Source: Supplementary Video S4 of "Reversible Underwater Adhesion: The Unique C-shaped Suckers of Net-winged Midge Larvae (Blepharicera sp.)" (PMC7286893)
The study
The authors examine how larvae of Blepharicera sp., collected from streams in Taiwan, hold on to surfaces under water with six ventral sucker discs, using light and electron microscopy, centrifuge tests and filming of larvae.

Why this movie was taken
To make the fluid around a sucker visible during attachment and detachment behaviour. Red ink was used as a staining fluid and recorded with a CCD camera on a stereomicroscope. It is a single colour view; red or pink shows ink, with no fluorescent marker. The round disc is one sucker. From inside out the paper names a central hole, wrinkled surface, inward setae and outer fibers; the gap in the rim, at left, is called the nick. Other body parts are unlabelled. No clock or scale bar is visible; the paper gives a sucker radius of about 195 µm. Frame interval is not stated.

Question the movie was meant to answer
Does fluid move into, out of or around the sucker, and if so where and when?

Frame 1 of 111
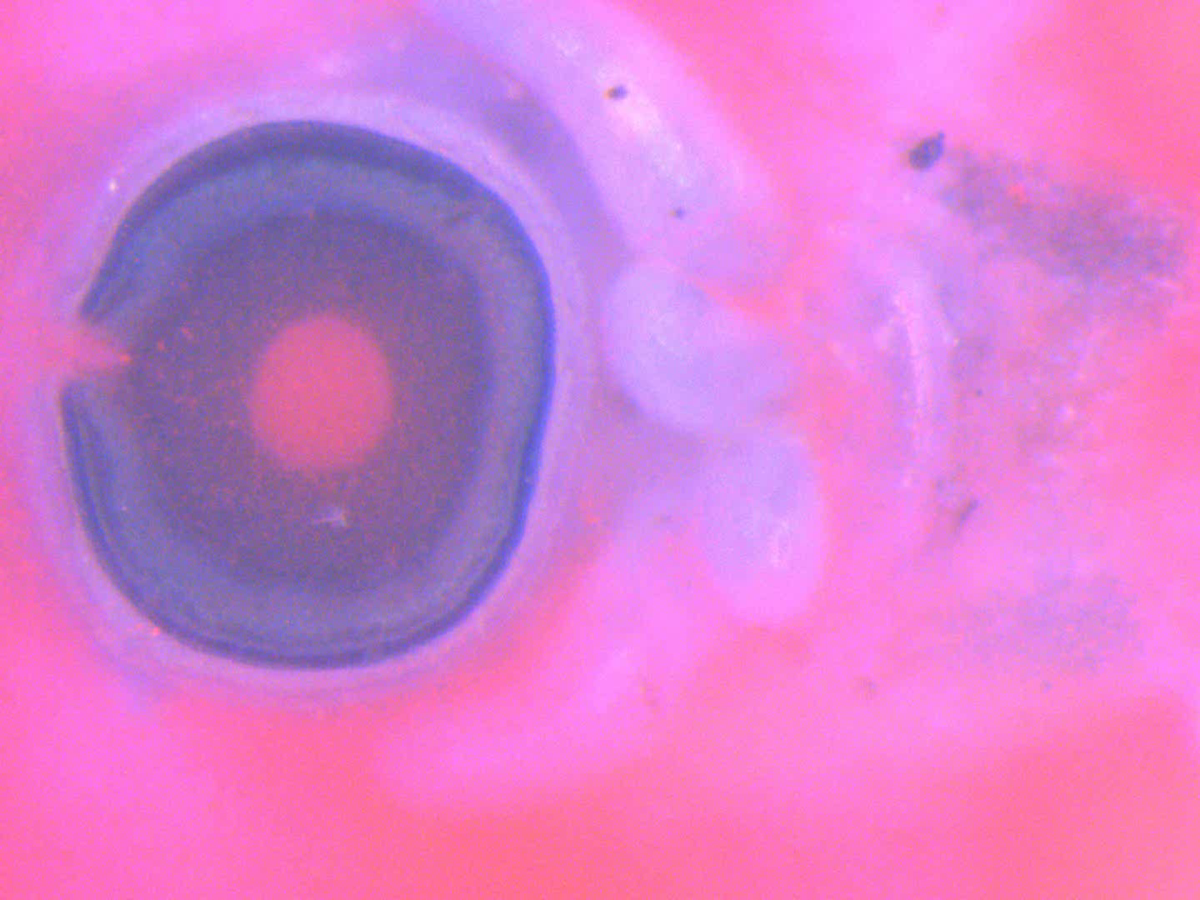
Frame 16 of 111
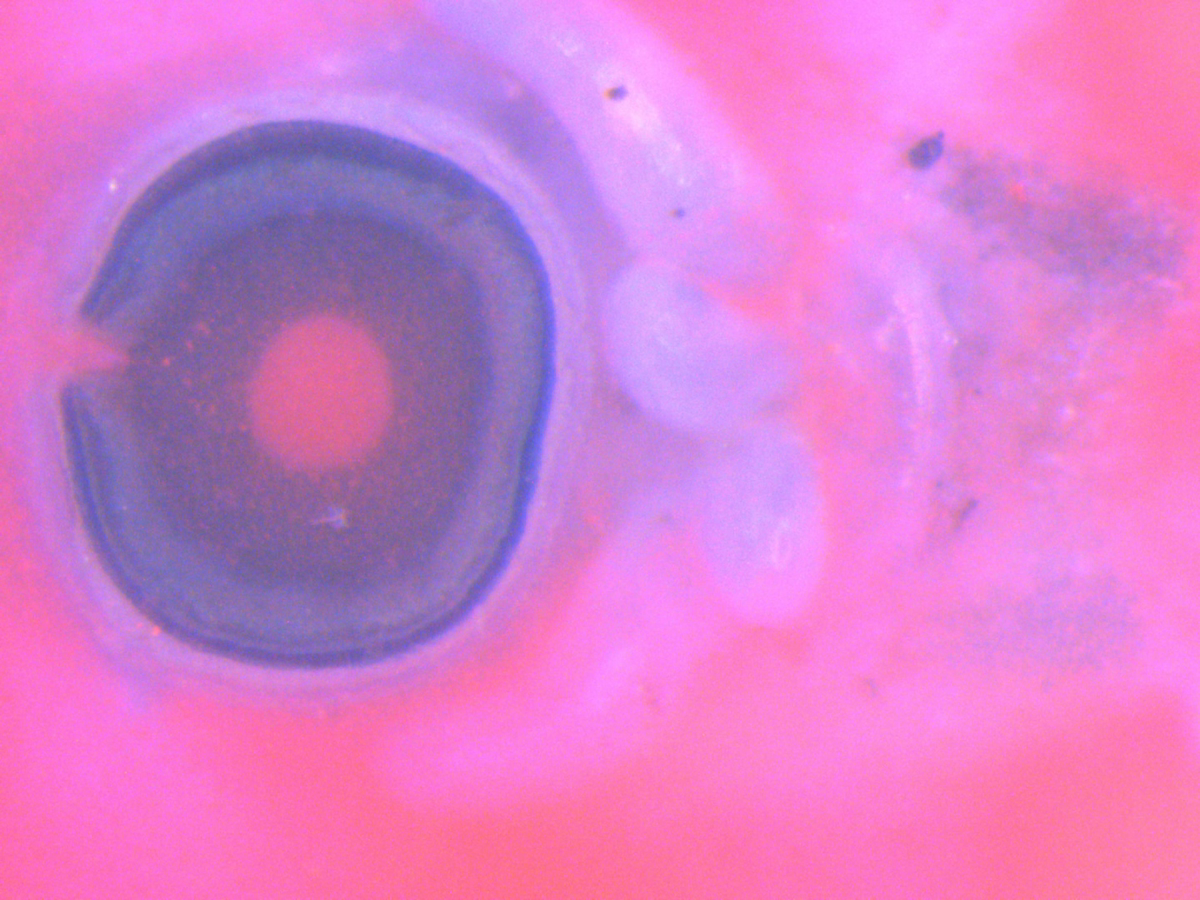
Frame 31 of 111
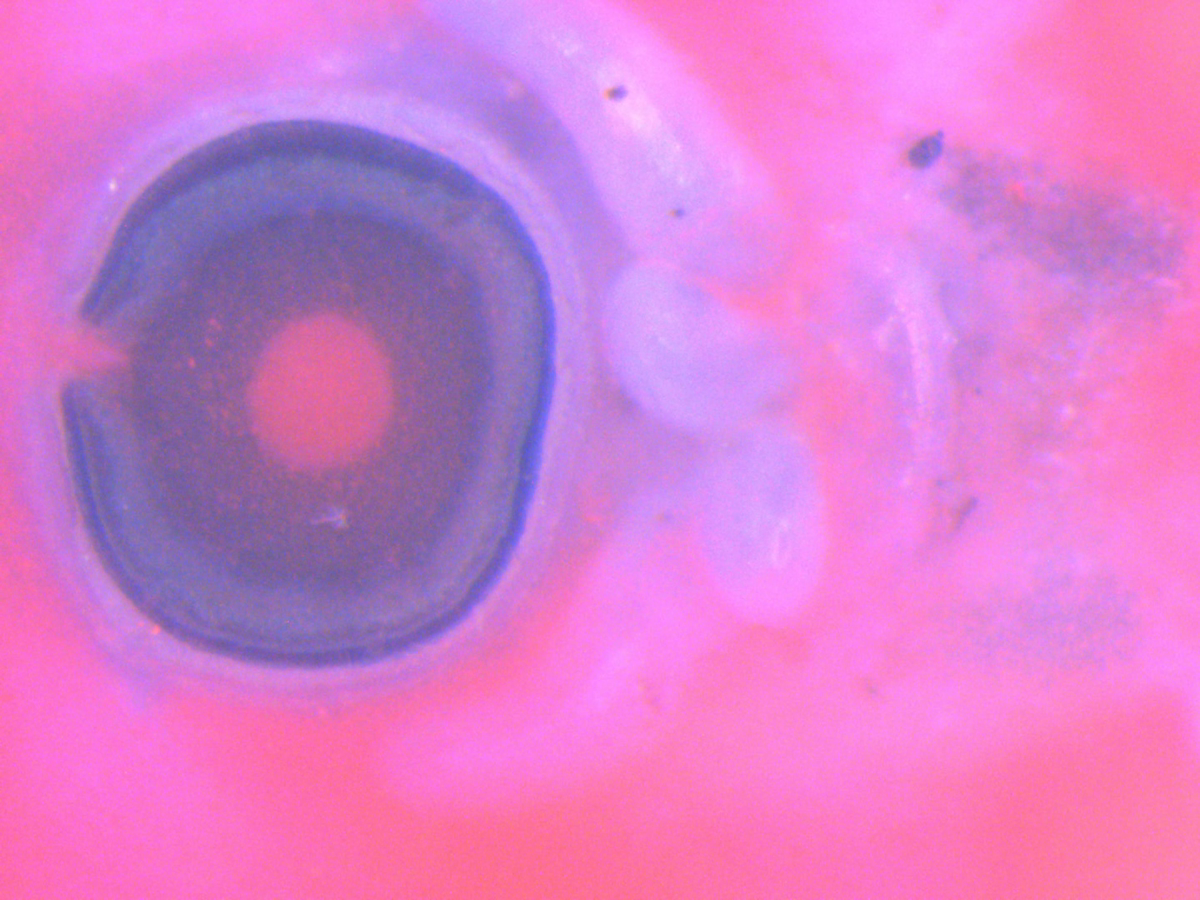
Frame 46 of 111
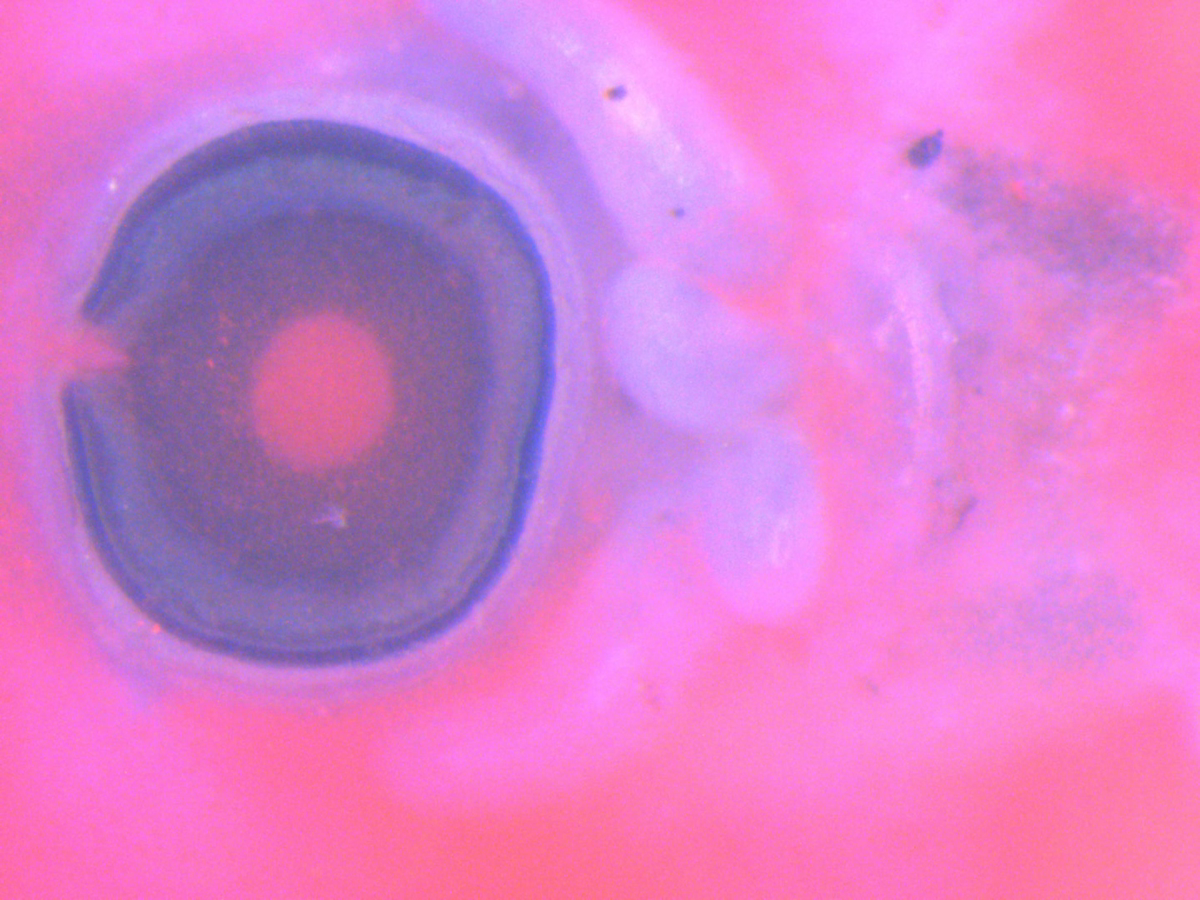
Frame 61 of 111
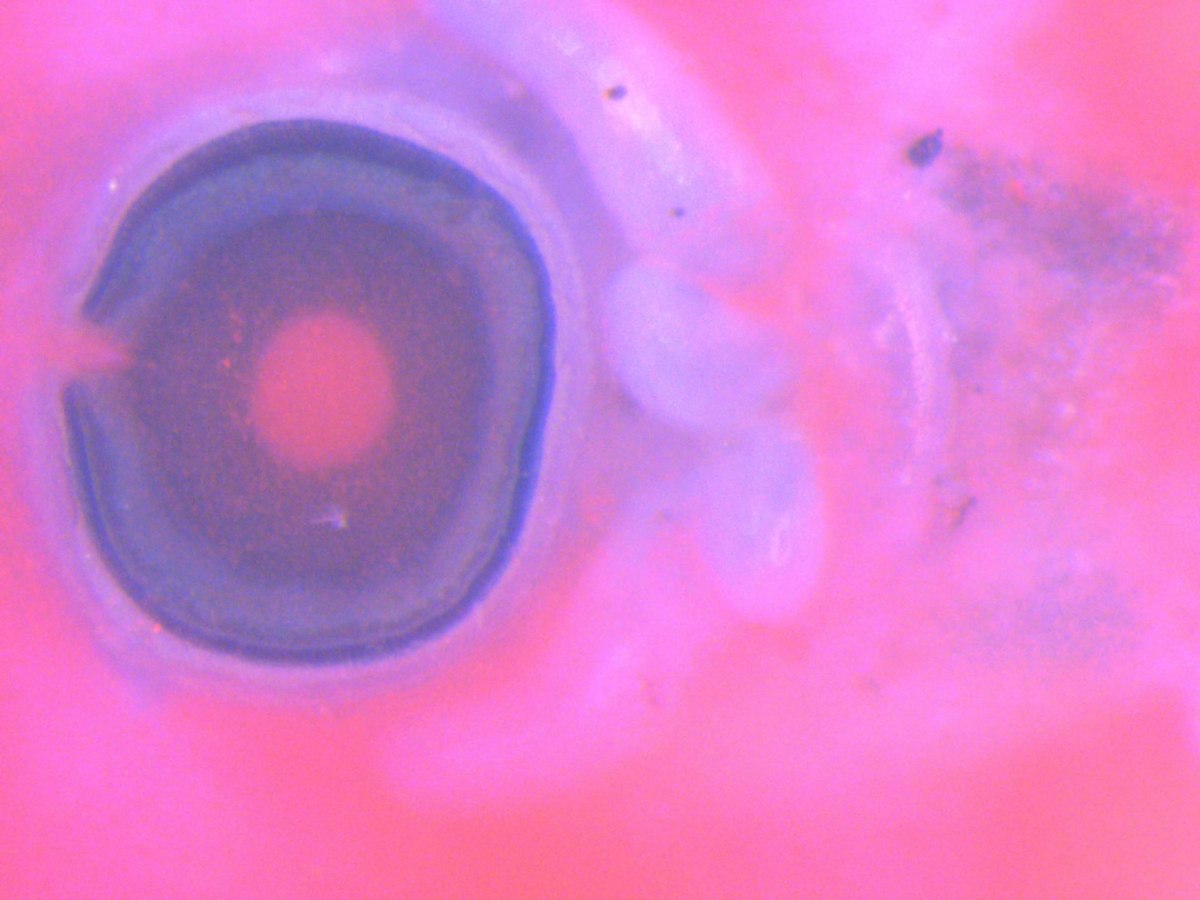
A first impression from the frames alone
A sucker in its grip posture slowly takes in fluid at the nick without opening it. Ink specks leave the nick side and creep inward without reversing, while the disc and hole barely move and the nick does not widen. In other blepharicerids the notch is known as a muscle-driven release valve. Here the probable notch also acts as a small, continuous leak while shut. The larva would then have to offset the leak or re-seal periodically, which is inference. Lower pressure in the chamber is the likeliest driver, but a slow piston rise, relaxation of the disc or an outside pressure difference are all possible.

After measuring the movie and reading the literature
Ink seeps through a midge sucker's rim gap
In one of one ink-flow movie of a midge larva's sucker, ink specks steadily fan inward from the gap in its rim while the gap narrows slightly; the paper already reports this entry, as a sucker about to let go, and a leak under a firm, shut grip is not shown.

What could not be tested comes first. Pressure, the height of the sucker and its piston, and whether release followed cannot be read from this top view. Two tests meant to show where the ink goes failed their controls.

A net-winged midge larva holds on with suction discs whose rim has one gap, the nick. The first reader saw ink specks creep inward from it and proposed a slow leak during a firm grip.

In the one sucker filmed, the inflow is real. With repeated frames removed, specks fan out from the nick, always inward. They slow from 5.5 px per image near the nick to 2.0 just before the central hole, and shuffled images lose the pattern. The nick does not open: tracking its two lips shows it narrowing about 3 px of roughly 60. The sucker is not quite still, though. The hole moves 7 px, faster with time, and the rim creeps up to 7 px while a fixed mark stays put.

Why ink enters remains open. A slowly lifting disc fits the fading flow well (R2 0.89-0.91), but so, nearly, does a broad central sink (0.88). Flow seems to vanish on the far side, yet faint planted specks there were also missed. The inner disc reddens as a thicker ink film might, but some tissue outside it reddens too. I favour loosening before release at about 40%, piston motion at 30%, and a leak under a firm grip at 18%.

The source paper already uses this movie to say that fluid enters through the nick when the sucker is about to detach. It contrasts S5, where a firmly attached sucker admits none. I found no inward specks in that one comparable movie (0 of 1), with the caution that its disc is much darker. Three other movies cannot test it. Figures 1, 3, 4 and 5 show anatomy and a drawing, not this flow.

In the related Hapalothrix, the nearest outside paper I opened, the notch is muscle-controlled and opens just before release; I found no flow tracking there. What is left as new is small: in one sucker, ink seeps in and slows while the nick narrows slightly and the disc creeps.

So the observation is confirmed and largely already reported. A shut nick, a firm grip, low pressure and periodic re-sealing are not shown. Neutral beads at a known frame rate, with side or interference imaging through to release, would separate lift, piston rise and leak.

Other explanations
1. Piston rise drawing ink toward the centre (30%). For: a muscle-driven piston is known in relatives; a broad central sink fits at 0.88. Against: a sink the size of the hole fits worse (0.73) and specks slow right up to the hole, though a gap deepening inward would also slow them.
2. Slow leak through the nick under a firm grip (18%). For: no widening, slight narrowing; inflow in all thirds. Against: the paper calls the sucker about to detach; 0 of 1 firmly attached sucker shows entry; the sucker creeps; an ink-coloured wedge fills the nick throughout, so nothing shows that it is shut. A leak and a growing chamber could occur together.
3. Creep of the disc shears or pumps the film (5%). Against: creep is 4-7 px, mostly across the nick axis; specks travel over 80 px along it.
4. Through-flow from an outside pressure difference, leaving at the far rim (4%). Profile fit is poor (0.00), but far-side sensitivity is too low to exclude faint outflow.
5. Specks outside the film, compression or reversed playback (3%). Fanning and unequal speeds exclude camera drift; depth and playback direction cannot be checked.

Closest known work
PMC7286893 (opened, source): same movie, same ink entry at the nick; it says pre-detachment and gives no measurement. New here: slowing, slight narrowing of the nick, and sideways creep, in one sucker. PMC8565926 (opened in passages; Kang et al. 2021, Hapalothrix lugubris): nearest outside paper; muscle-controlled V-notch opens just before detachment, detachment is 'often preceded' by opening, and the piston lowers pressure; no ink or flow tracking in the passages read. Kang et al. 2019 on Liponeura, cited there, was not found and not read. PMC8942358 (search opening only): synthetic microcup, detachment by seal breaking.

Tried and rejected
Camera drift: rejected by fanning and unequal speeds. Repeated frames removed. Shuffled-order null: no coherent flow. Far-side flow as proof that ink is stored: withdrawn after failing its injection control. Reddening as proof of a thicker film: withdrawn because regions outside the chamber also redden. Uniform lift as the clear winner: weakened by a broad central sink fitting nearly as well. Hole-edge and inner-ring tracking too noisy; half-movie flow profiles had outliers. Whether the S4 nick is wider than the S5 nick: not settled.

